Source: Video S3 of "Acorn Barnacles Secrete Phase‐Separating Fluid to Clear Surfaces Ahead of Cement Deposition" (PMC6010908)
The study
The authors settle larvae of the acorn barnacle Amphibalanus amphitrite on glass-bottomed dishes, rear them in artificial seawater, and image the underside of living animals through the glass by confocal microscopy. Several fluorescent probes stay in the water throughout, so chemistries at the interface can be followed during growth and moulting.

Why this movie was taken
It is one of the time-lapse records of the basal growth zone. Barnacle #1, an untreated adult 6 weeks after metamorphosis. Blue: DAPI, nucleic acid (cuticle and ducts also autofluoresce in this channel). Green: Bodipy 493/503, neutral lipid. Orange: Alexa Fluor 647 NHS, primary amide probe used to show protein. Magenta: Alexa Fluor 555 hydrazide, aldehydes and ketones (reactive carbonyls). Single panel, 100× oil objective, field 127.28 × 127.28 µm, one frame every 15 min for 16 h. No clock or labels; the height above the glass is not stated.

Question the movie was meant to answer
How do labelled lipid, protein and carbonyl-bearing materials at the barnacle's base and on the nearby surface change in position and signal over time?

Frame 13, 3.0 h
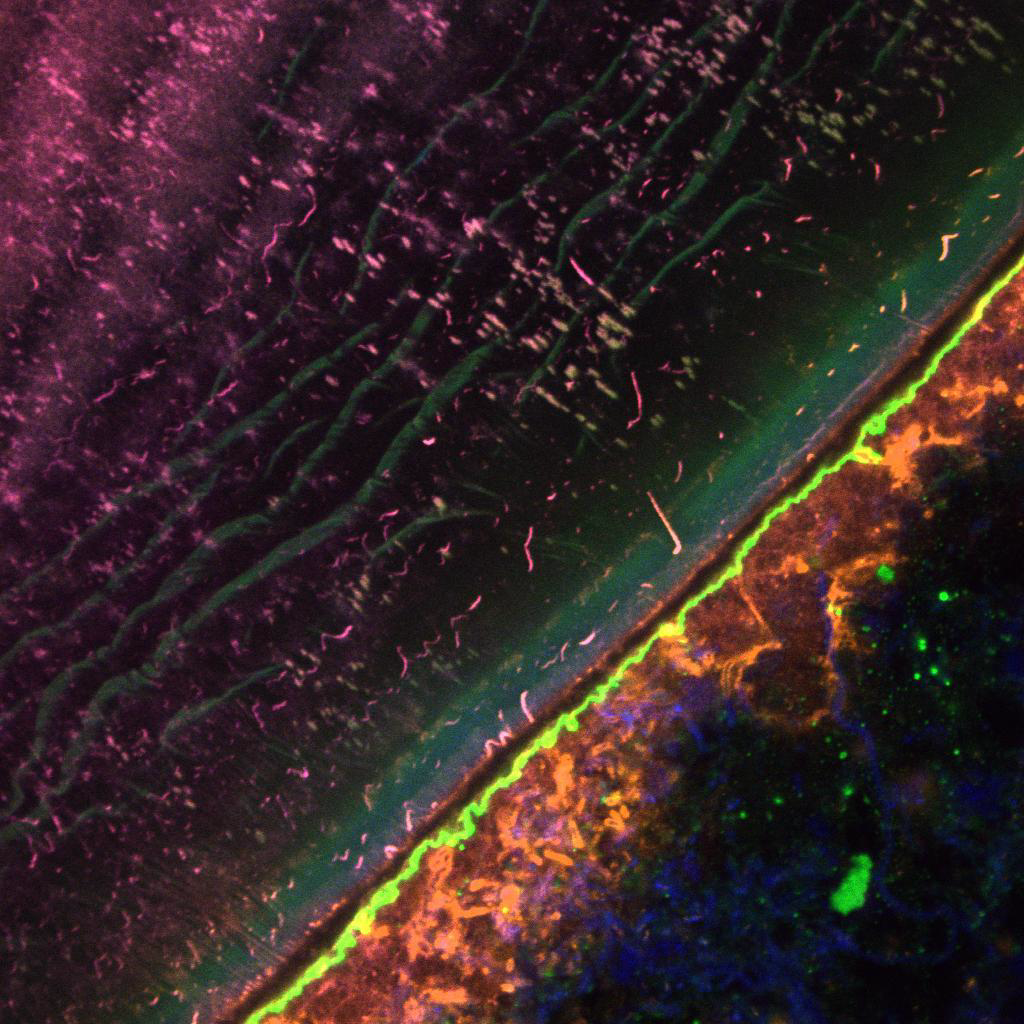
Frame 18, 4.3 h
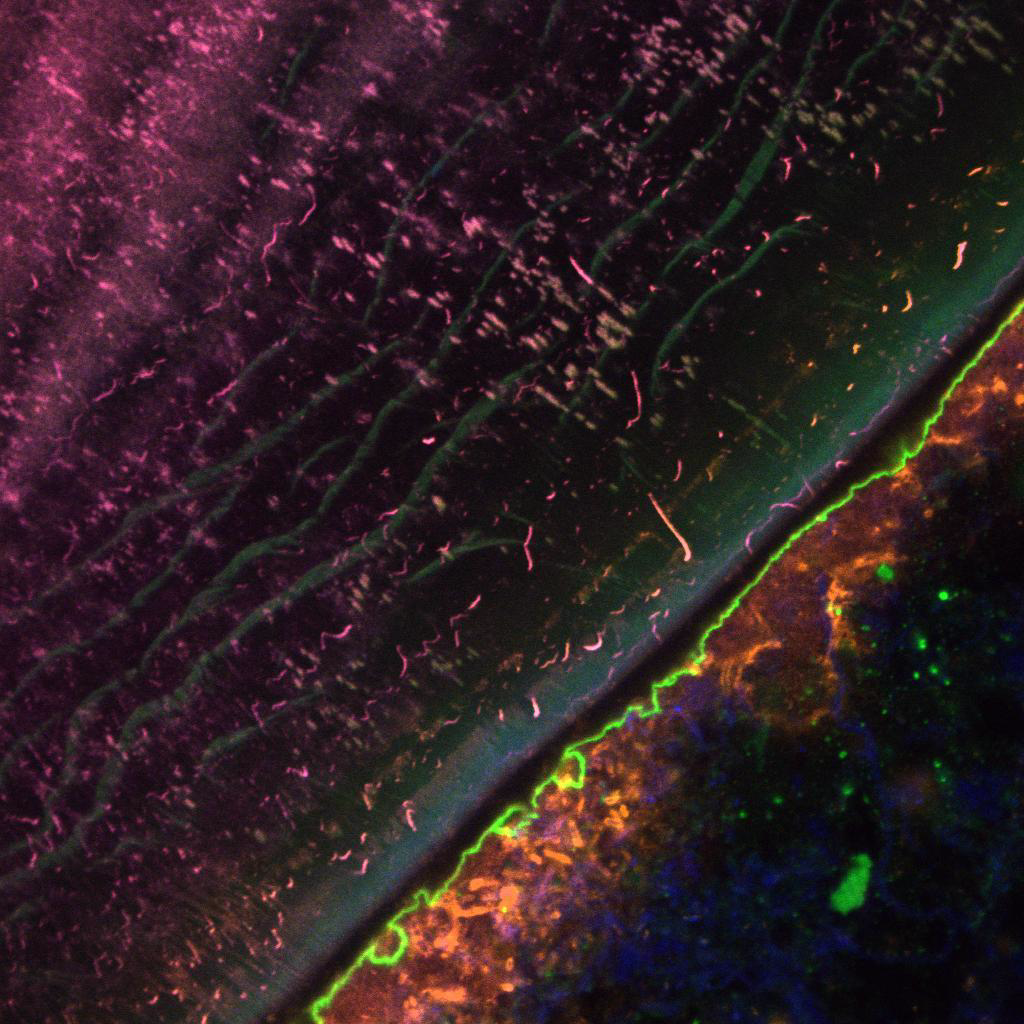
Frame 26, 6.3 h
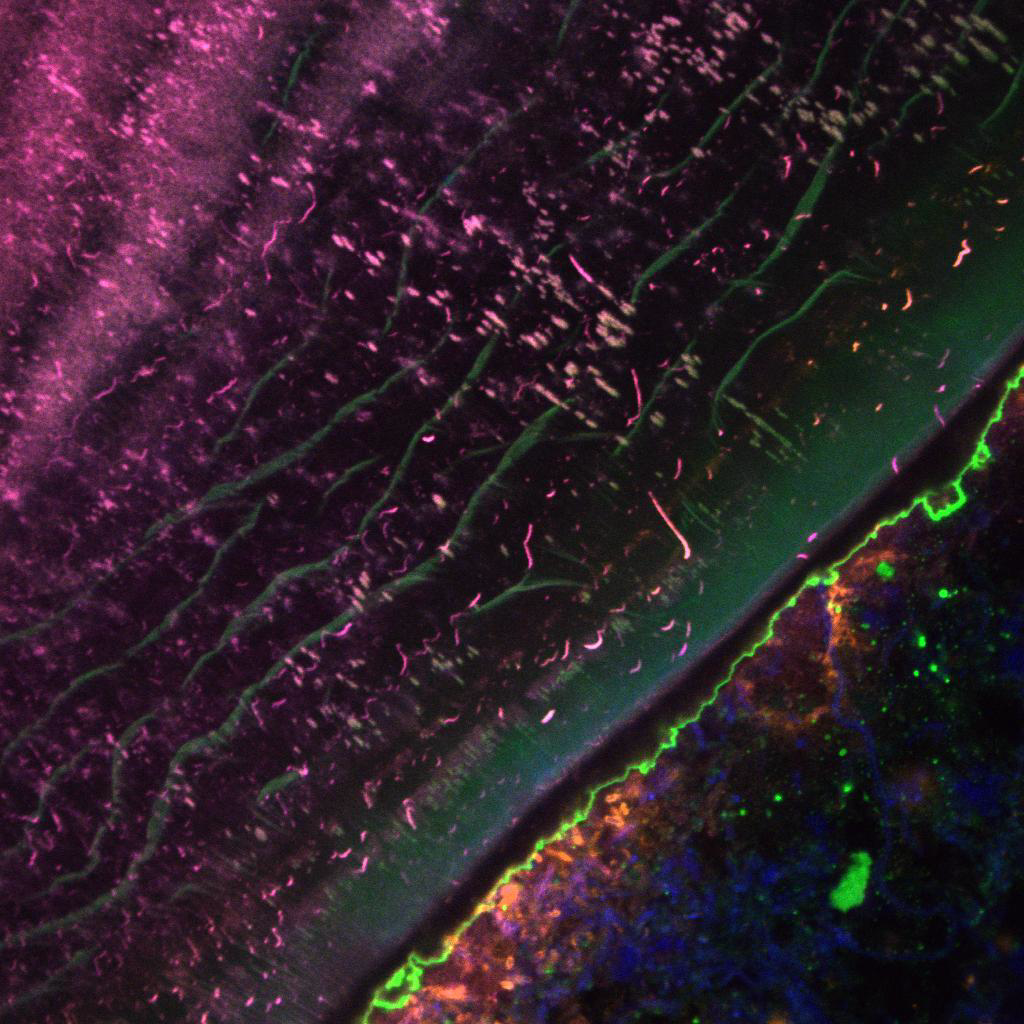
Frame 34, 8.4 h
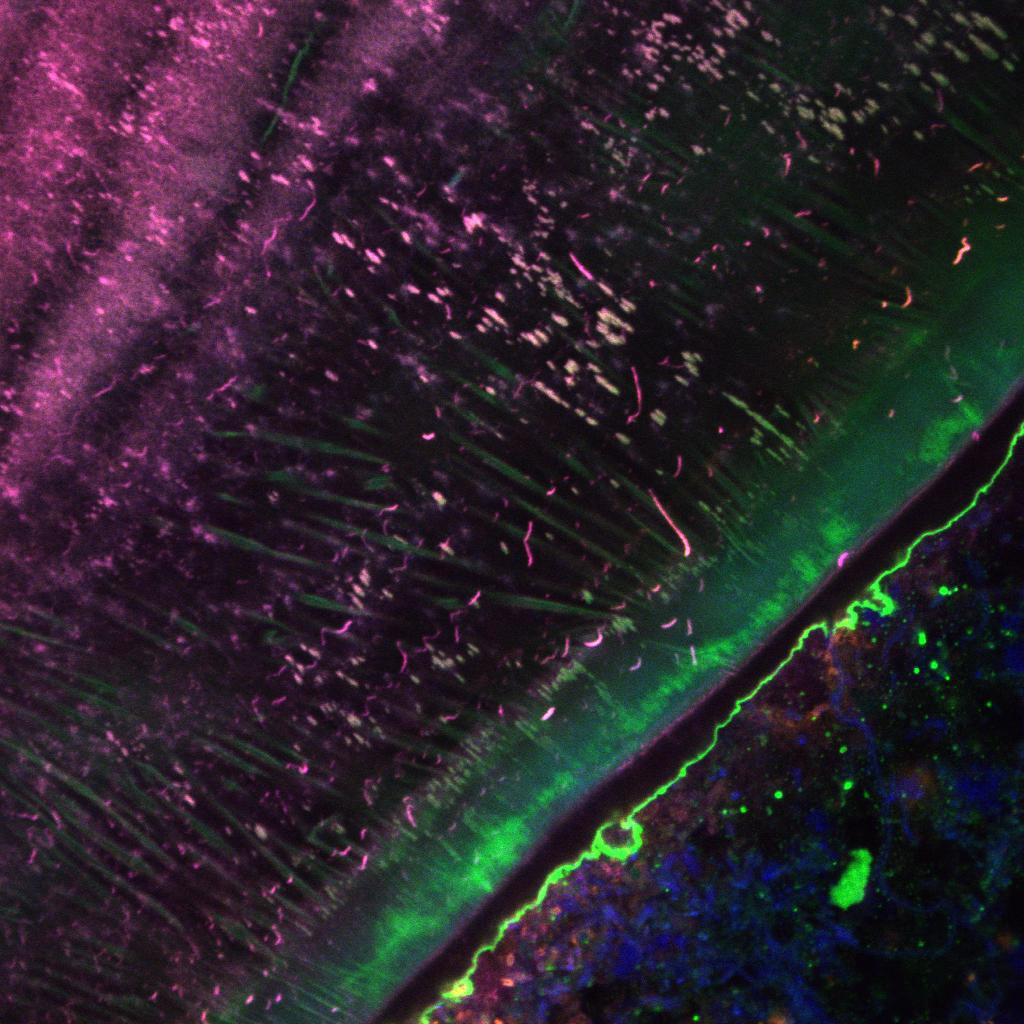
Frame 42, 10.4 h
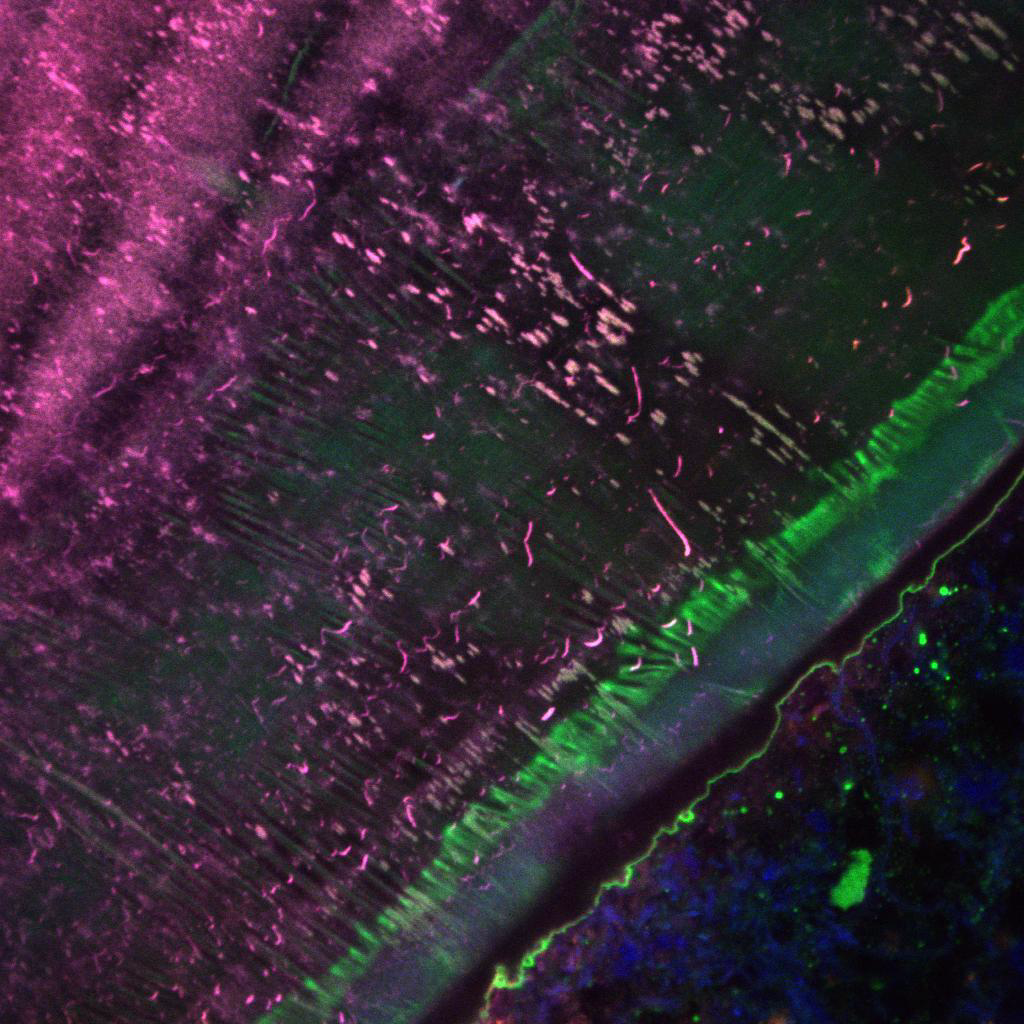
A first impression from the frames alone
Folds of the basal sheet switch from margin-parallel to radial within one frame. Seen: ridges parallel to the rim slide outward past fixed hydrazide-positive bodies for hours, fade from about 7.1 h, and are replaced by streaks running toward the rim by 8.1 h. The bodies on the glass stay sharp. My notes record a similar change in a companion recording at another focal height. Established: the base of this species is reported to stretch and then be replaced at moults. Inference: stretched cuticle detaches, or a new layer with its own tension pattern takes its place. The speed suggests a mechanical threshold rather than slow synthesis.

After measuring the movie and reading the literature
Moulted barnacle base skin wrinkles the other way
In one barnacle, folds that had slid outward along the rim for hours vanished and were replaced within about 15 minutes by streaks running toward the rim, at the moment the source paper labels as the moult; two other animals lost their folds less cleanly.

Two limits first. The decisive test, a z-stack at every time point, does not exist for these movies. The clean switch was seen in 1 of 3 animals filmed through the change.

A barnacle grows outward over the glass wearing a thin cuticle under its rim. In barnacle #1 that sheet carries folds parallel to the rim. They slide outward for almost eight hours past bodies fixed to the glass, outer folds faster, so five tracked ridges spread about 1.6-fold. The folds slow and dim before the switch. Between frames 32 and 33, ending at 8.0 h, they are gone and streaks running toward the rim fill the zone. The texture angle turns from about 37 to 150 degrees, and the bodies-masked order parameter makes its largest step there.

The glass-bound bodies do not shift or clearly blur, although small brightness and sharpness changes accompany frames 32-34. The companion movie of the same animal at a higher plane changes in the same frame. There, transient radial wrinkles cross finer rim-parallel folds that were already present and carry on. Two fold systems always present at different depths is therefore unlikely, but not excluded.

The two layers then move differently. In the inner and middle windows the streaks shift 0-2 px/h from frame 35, against 8-20 for the upper folds. In the lower-left window the lower layer moves again, 6-11 px/h by frames 37-45, against 14-17. Matches are weak, streaks lie along the motion, and the inner window had already slowed to 4 px/h before the step. The lag is suggestive and was measured in one animal.

Barnacle #2 turned over 1-2 h into a fan of wrinkles, with a fall in signal that leaves a height change possible. Barnacle #3 lost its ridges to short, disordered wrinkles; its order parameter never went negative. S4 and S7, sampled coarsely, showed no switch and look post-moult.

The source explains the event. Figure 2 places this animal at 8 h under Ecdysis, shows these streaks, and marks the old cuticle; the text says the moulted cuticle becomes taut and rips. The first reader's detachment idea is supported. Tension direction and a mechanical threshold are untested, and speed at 15-min sampling does not show one.

What remains is a detail of a reported moult: the change of fold direction and the layer lag. Figures 1, 3 and 4 were read only as legends, and the older Burden papers could not be read.

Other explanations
1) Both fold systems always present, only the sampled plane changes: 10%. The test it needs, a z-stack per time point, is not supplied. FOR: heights between 0.6 and 3.0 um unsampled; Figure 2 labels the low plane 0.6 and later 0.4 um; small brightness and sharpness changes at frames 32-34. AGAINST: bodies and debris do not shift or blur clearly; radial wrinkles absent before and present after in both planes.
2) A new sheet with its own radial pattern enters the plane: 5%. FOR: diffuse green rises after frame 34. AGAINST: folds of the new layer in the higher plane are rim-parallel and keep moving.
3) Mechanical threshold sets the timing: cannot tell, about 15% as a contributor. FOR: about 1.6-fold stretch and fading before the step. AGAINST: sampling is 15 min; barnacle #2 took 1-2 h; the paper describes a moult cycle with the body moulting at the same time. Speed does not show a threshold.
4) Shallow lipid smears on the glass rather than cuticle: 5%. FOR: nearly stationary. AGAINST: appear at once far behind the rim and also in the 3 um plane.
5) Splice, drift or display scaling: under 2%.
For barnacle #2 a height change is not excluded: mean green in the zone falls from 36.9 to 19.8 at frame 20->21; focus was not checked in S2 or S5.

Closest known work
Nearest: PMC6010908 (source; opened). Same animal, event and images, explained as ecdysis. Left over: fold direction before versus after, its abruptness in one animal, and layer motion. PMC11293433 (opened, keyword passages): existing basal cuticle is stretched in radial growth and partly degrades as a new one forms above it at a moult; same process, no wrinkle direction in those passages. PMC4619306 (opened, keyword passages): moult stages and cement genes; stage A lasts about 4 h after a moult; no basal mechanics in those passages. PMC11883442 (not opened, abstract only): shrimp tail cuticle furrows extend during moulting; different organ. The Burden et al. papers on cuticle slip, cited by the source, were not found or read, so an earlier description cannot be excluded.

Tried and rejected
Time alignment of S1 with the main movie by debris brightness gave a weak broad peak at lag 1-3 frames (r 0.16 at lag 2, 0.07 at lag 0), so it did not confirm a shared clock; that rests on Figure 2 times and the common step. Whole-frame correlation did not pick out the step: 32->33 is not among the six lowest in the main movie, though it is second lowest in S1; the moult of S2 and S5 is not among theirs. First displacement run failed on a library argument. The first shift estimator has a (+1,+1) px self-offset and zero-filled masks; masked matching replaced it. S5 order never became negative (0.54 at frame 21, 0.18 at 25), so it is not a 90-degree switch. The S2 angle moved from 129 to about 190 deg over frames 20-28, then back to 125 by frame 34.

